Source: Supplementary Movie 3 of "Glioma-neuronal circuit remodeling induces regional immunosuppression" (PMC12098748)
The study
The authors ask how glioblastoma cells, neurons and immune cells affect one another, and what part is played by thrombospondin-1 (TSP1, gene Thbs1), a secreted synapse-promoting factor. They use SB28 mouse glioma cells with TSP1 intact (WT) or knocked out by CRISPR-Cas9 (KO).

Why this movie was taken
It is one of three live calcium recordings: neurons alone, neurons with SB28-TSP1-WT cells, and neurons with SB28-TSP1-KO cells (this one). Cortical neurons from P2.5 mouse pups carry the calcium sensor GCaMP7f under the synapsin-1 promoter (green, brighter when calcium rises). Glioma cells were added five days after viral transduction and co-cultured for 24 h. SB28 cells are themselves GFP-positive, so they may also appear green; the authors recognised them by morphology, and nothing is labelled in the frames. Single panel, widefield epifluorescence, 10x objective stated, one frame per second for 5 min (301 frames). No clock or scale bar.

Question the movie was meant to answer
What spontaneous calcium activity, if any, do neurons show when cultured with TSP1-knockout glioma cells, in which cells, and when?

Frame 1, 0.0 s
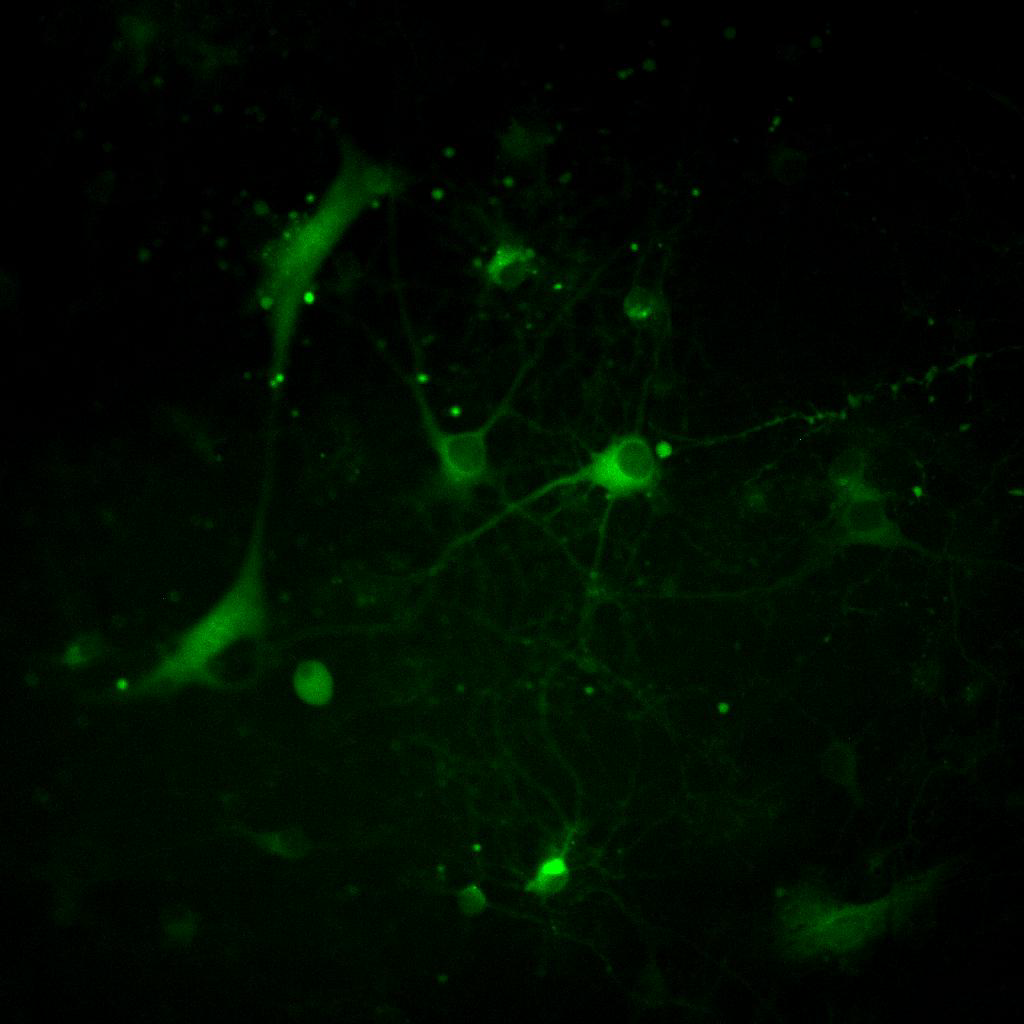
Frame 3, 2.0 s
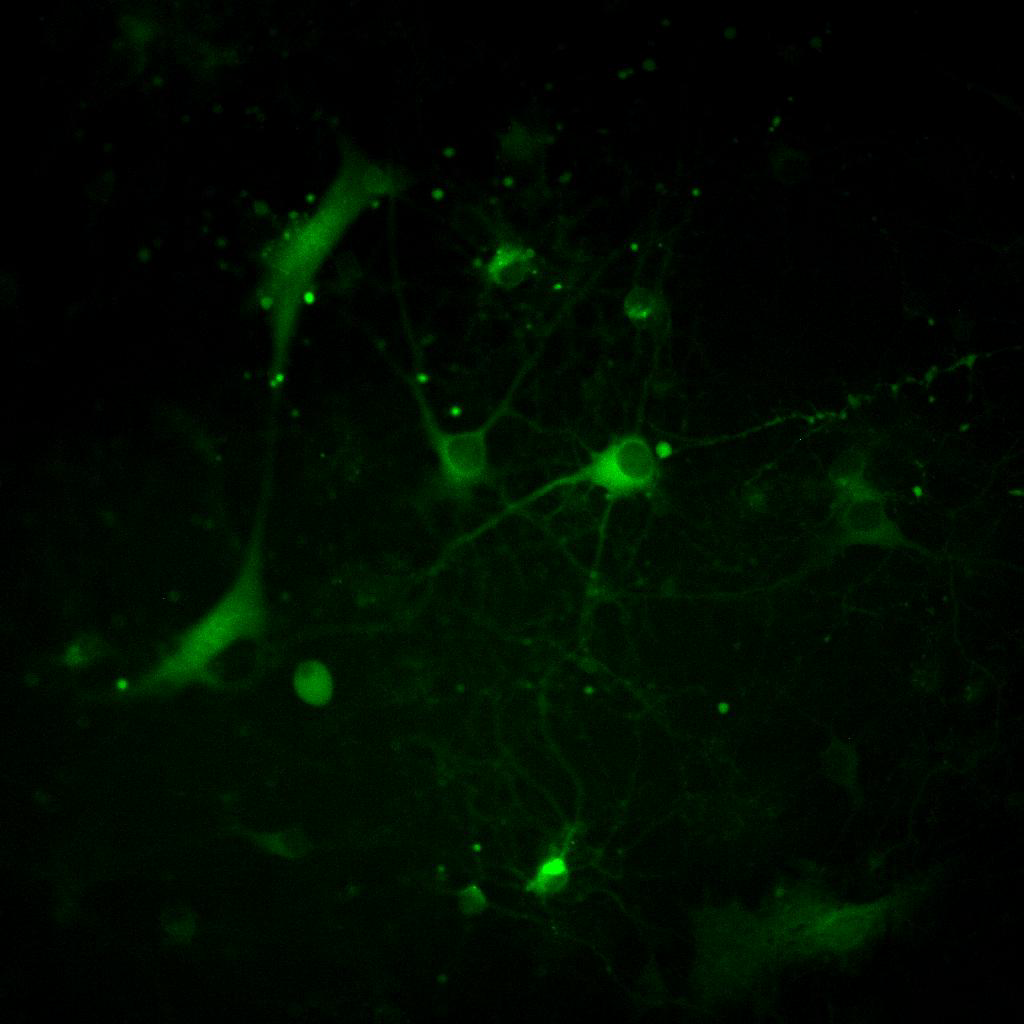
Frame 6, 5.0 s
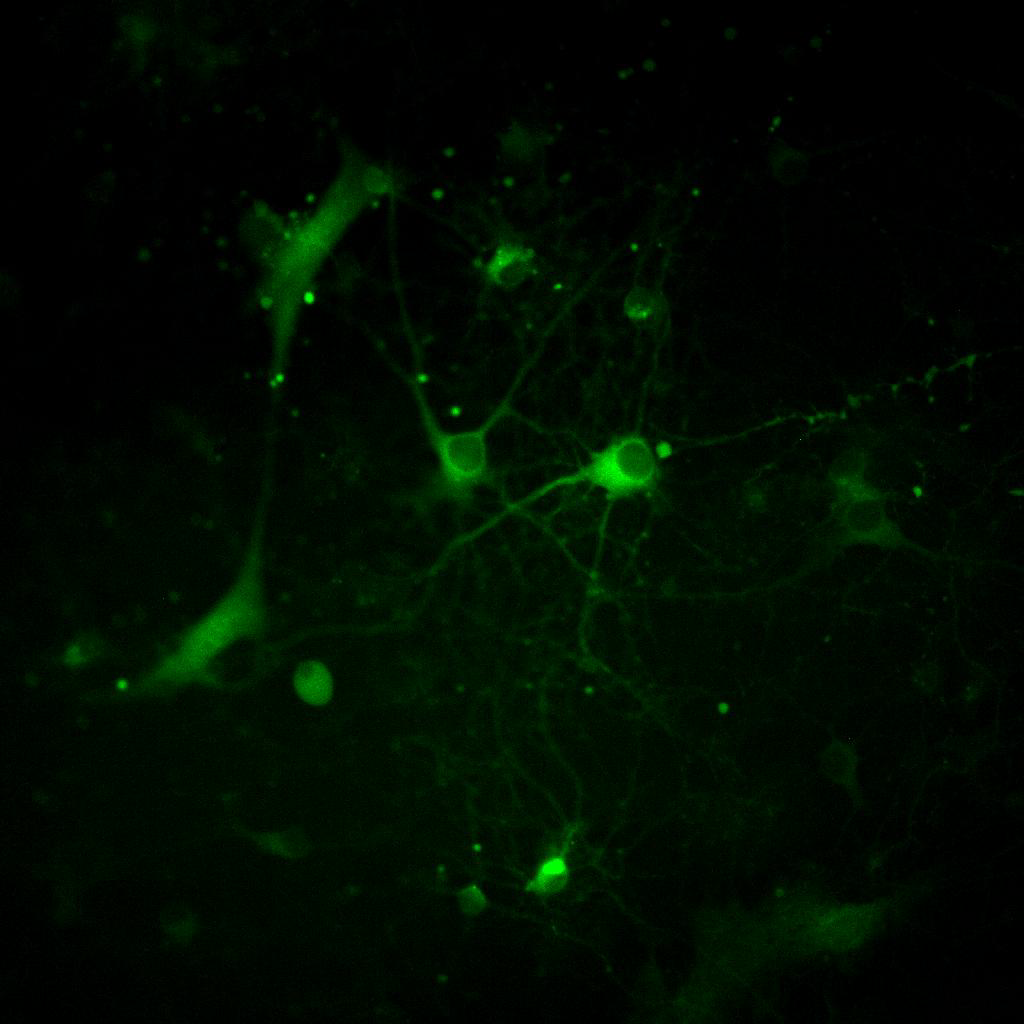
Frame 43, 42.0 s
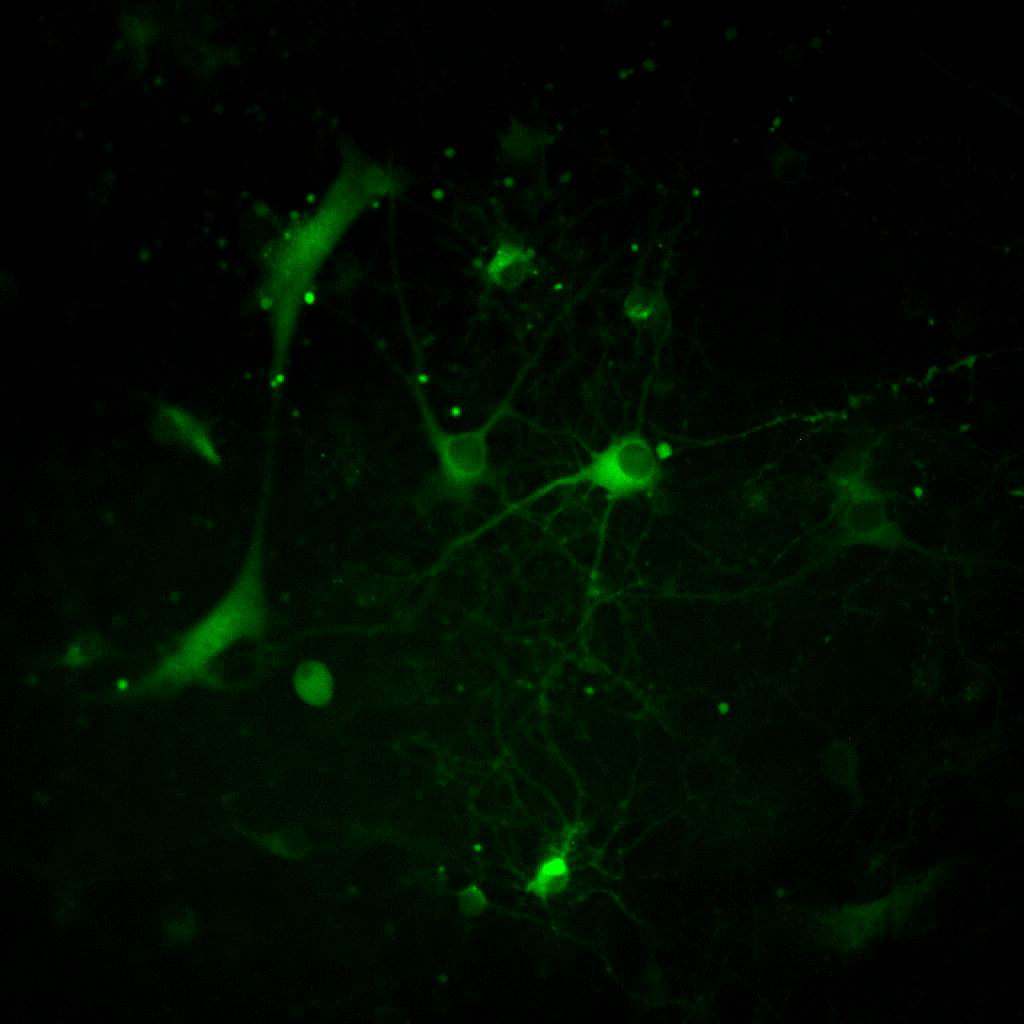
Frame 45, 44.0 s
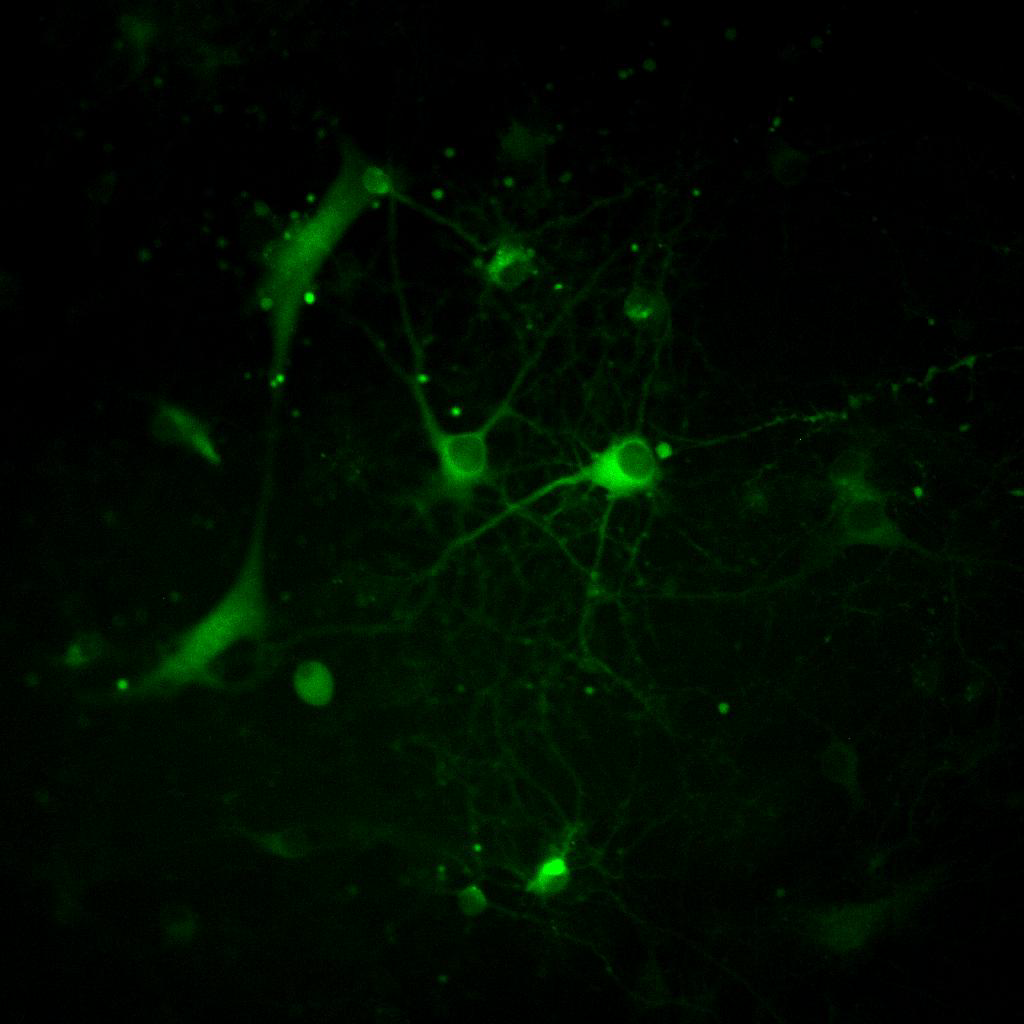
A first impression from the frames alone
Slow calcium waves cross between two flat cells in one direction only. The lobed cell lit before the edge cell in all three waves that involved both (about 50-65, 160-175 and 259-275 s). The waves that ran inward through the edge cell (about 0-8, 37-46 and 117-132 s) did not light the lobed cell. The split is 3 of 3 against 0 of 3, within one pair of cells. Gap junctions often pass IP3 both ways, so a one-way route suggests unequal IP3 production or sensitivity, a volume mismatch (a small cell may not load a large one), rectifying junctions, or ATP release from only one partner. Refractoriness cannot explain all the failures, because the lobed cell showed no wave between about 65 and 117 s. The mechanism is a guess, and the number of waves is small.

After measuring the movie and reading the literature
Calcium waves cross two flat cells one way
In one pair of flat, probably glial, cells in a neuron and glioma culture, slow calcium waves passed from the first cell to the second in 3 of 3 cases and from the second to the first in 0 of 2, which is too few to call the route one-way.

What would settle this could not be run: reverse waves reaching the lobed cell more than about 110 s after its last wave, junction and receptor blockers, dye transfer, staining. What follows is one pair of cells in one movie.

Two thin, spread cells at the lower right carry slow calcium waves that look glial rather than neuronal: a front crawls through the cell over seconds, and the cell stays lit for about ten. A kymograph across both shows the main claim directly. In 3 of 3 waves the front swept the lobed cell, paused 1.1-1.8 s at a dim gap, then crossed the edge cell to its far tail. The lobed cell had been lit first at its left end twice and its right lobe once, so the crossing is not an accident of one path.

The reverse count needs correcting. One of three inward waves (frames 37-46) faded in the edge cell's body and never tested the boundary. Two reached the contact side at full strength and did not cross. At frame 124 the lobed side stayed flat, where a forward wave raises it by about 19 counts. So the score is 3 of 3 against 0 of 2, p = 0.10, and the first of those two began before recording.

Refractoriness was ruled out too quickly by the first reader. Silence is not readiness: the lobed cell fired only at intervals of about 109 and 100 s, and the clean failure came 71 s after its last wave. On the other side, the edge cell carried a full wave after only 40 s. Slow recovery and lasting differences in sensitivity or load therefore remain equally open.

Several measurements weaken the two-cell picture. A small process lit ahead of its surroundings in an inward wave and led the main contact zone in 2 of 3 forward waves, so entry may be through two sites or a third cell. A neuronal burst at frame 263 fell between the two cells' onsets in the third forward wave. Upstream, activity at a left-hand cell preceded the lobed cell twice and was not lit in return once, but part of that cell lit after the lobed cell in the third wave.

Movies 1 and 2 have slow cells but no clear pair in the automatic map. The paper analyses neurons; Fig. 3 and Supplementary Fig. 12 do not name or plot these cells. Astrocyte models already include relay, failure and refractory states, and direction set by sensitivity gradients is described in liver. In eight searches I saw no measured pair like this one. Relay is seen; its one-way nature, and any mechanism, are untested.

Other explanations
1. A hidden or third cell relays or drives both, about 0.20. For: inward waves enter from beyond the visible cells; the process at (800,862) lights ahead of its surroundings in an inward wave and leads the main contact zone in 2 of 3 forward waves. Against: short, similar delays from different starting points. Not excluded.
2. Truly rectifying junction or ATP release from one partner only, about 0.05. For: 3/3 against 0/2. Against: only two reverse trials; no blocker or dye transfer.
3. Chance with symmetric but unreliable passing, about 0.05. For: p = 0.10 and after-the-fact choice. Against: nothing beyond the small count.
4. Artefact (scatter, focus, duplicated frames), under 0.01: fronts travel and the lobed cell is flat during failures.
5. The cells are glioma: not stained. Supplementary Fig. 12a labels two other cells, upper and lower left, as SB28, which makes this unlikely but does not exclude it.

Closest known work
Nearest opened: PMC3997029 (passages), astrocyte network model with bidirectional IP3 coupling, cells that are unactivated, activated or refractory, and propagation failures. Same: relay with a cell-to-cell delay, failures, refractory state. Differs: theory, no measured direction-dependent pair.
PMC6180170 (passages): liver waves; directed influence between neighbours, and modelled waves that follow gradients of signalling sensitivity. Differs: stimulated liver, population scale.
PMC3706728 (passages): model of spontaneous ATP-mediated waves in cultured astrocyte networks that end on their own; no pairwise direction test in what I read.
PMC2928752 (keyword passages): nonlinear gap junction wave model; no hit on one-way transfer. PMC7987795 and PMC8239356 (keyword passages): no hit on one-way coupling.
PMC5640625 (abstract only): cultured astrocyte waves by gap junction near and ATP far; mechanically evoked.
From memory only, a lead and not tested: one-way tracer coupling between glial types reported in the 1990s.
Left as new: only this one pair's 3/3 against 0/2.

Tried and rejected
Scatter as the cause of crossings: rejected, fronts travel on through the edge cell for 5-8 s. Wave at 37-46 as a junction failure: rejected, it died in the cell body. Neuronal burst as the common trigger: rejected for the first two forward crossings (no burst at the crossing); for the third it cannot be wholly excluded, since a burst at frame 263 fell between lobed onset and edge entry. Plateau search in the other movies: no usable pair. My first sustained-event map was swamped by noise in dark areas of the main movie and is not used as evidence.

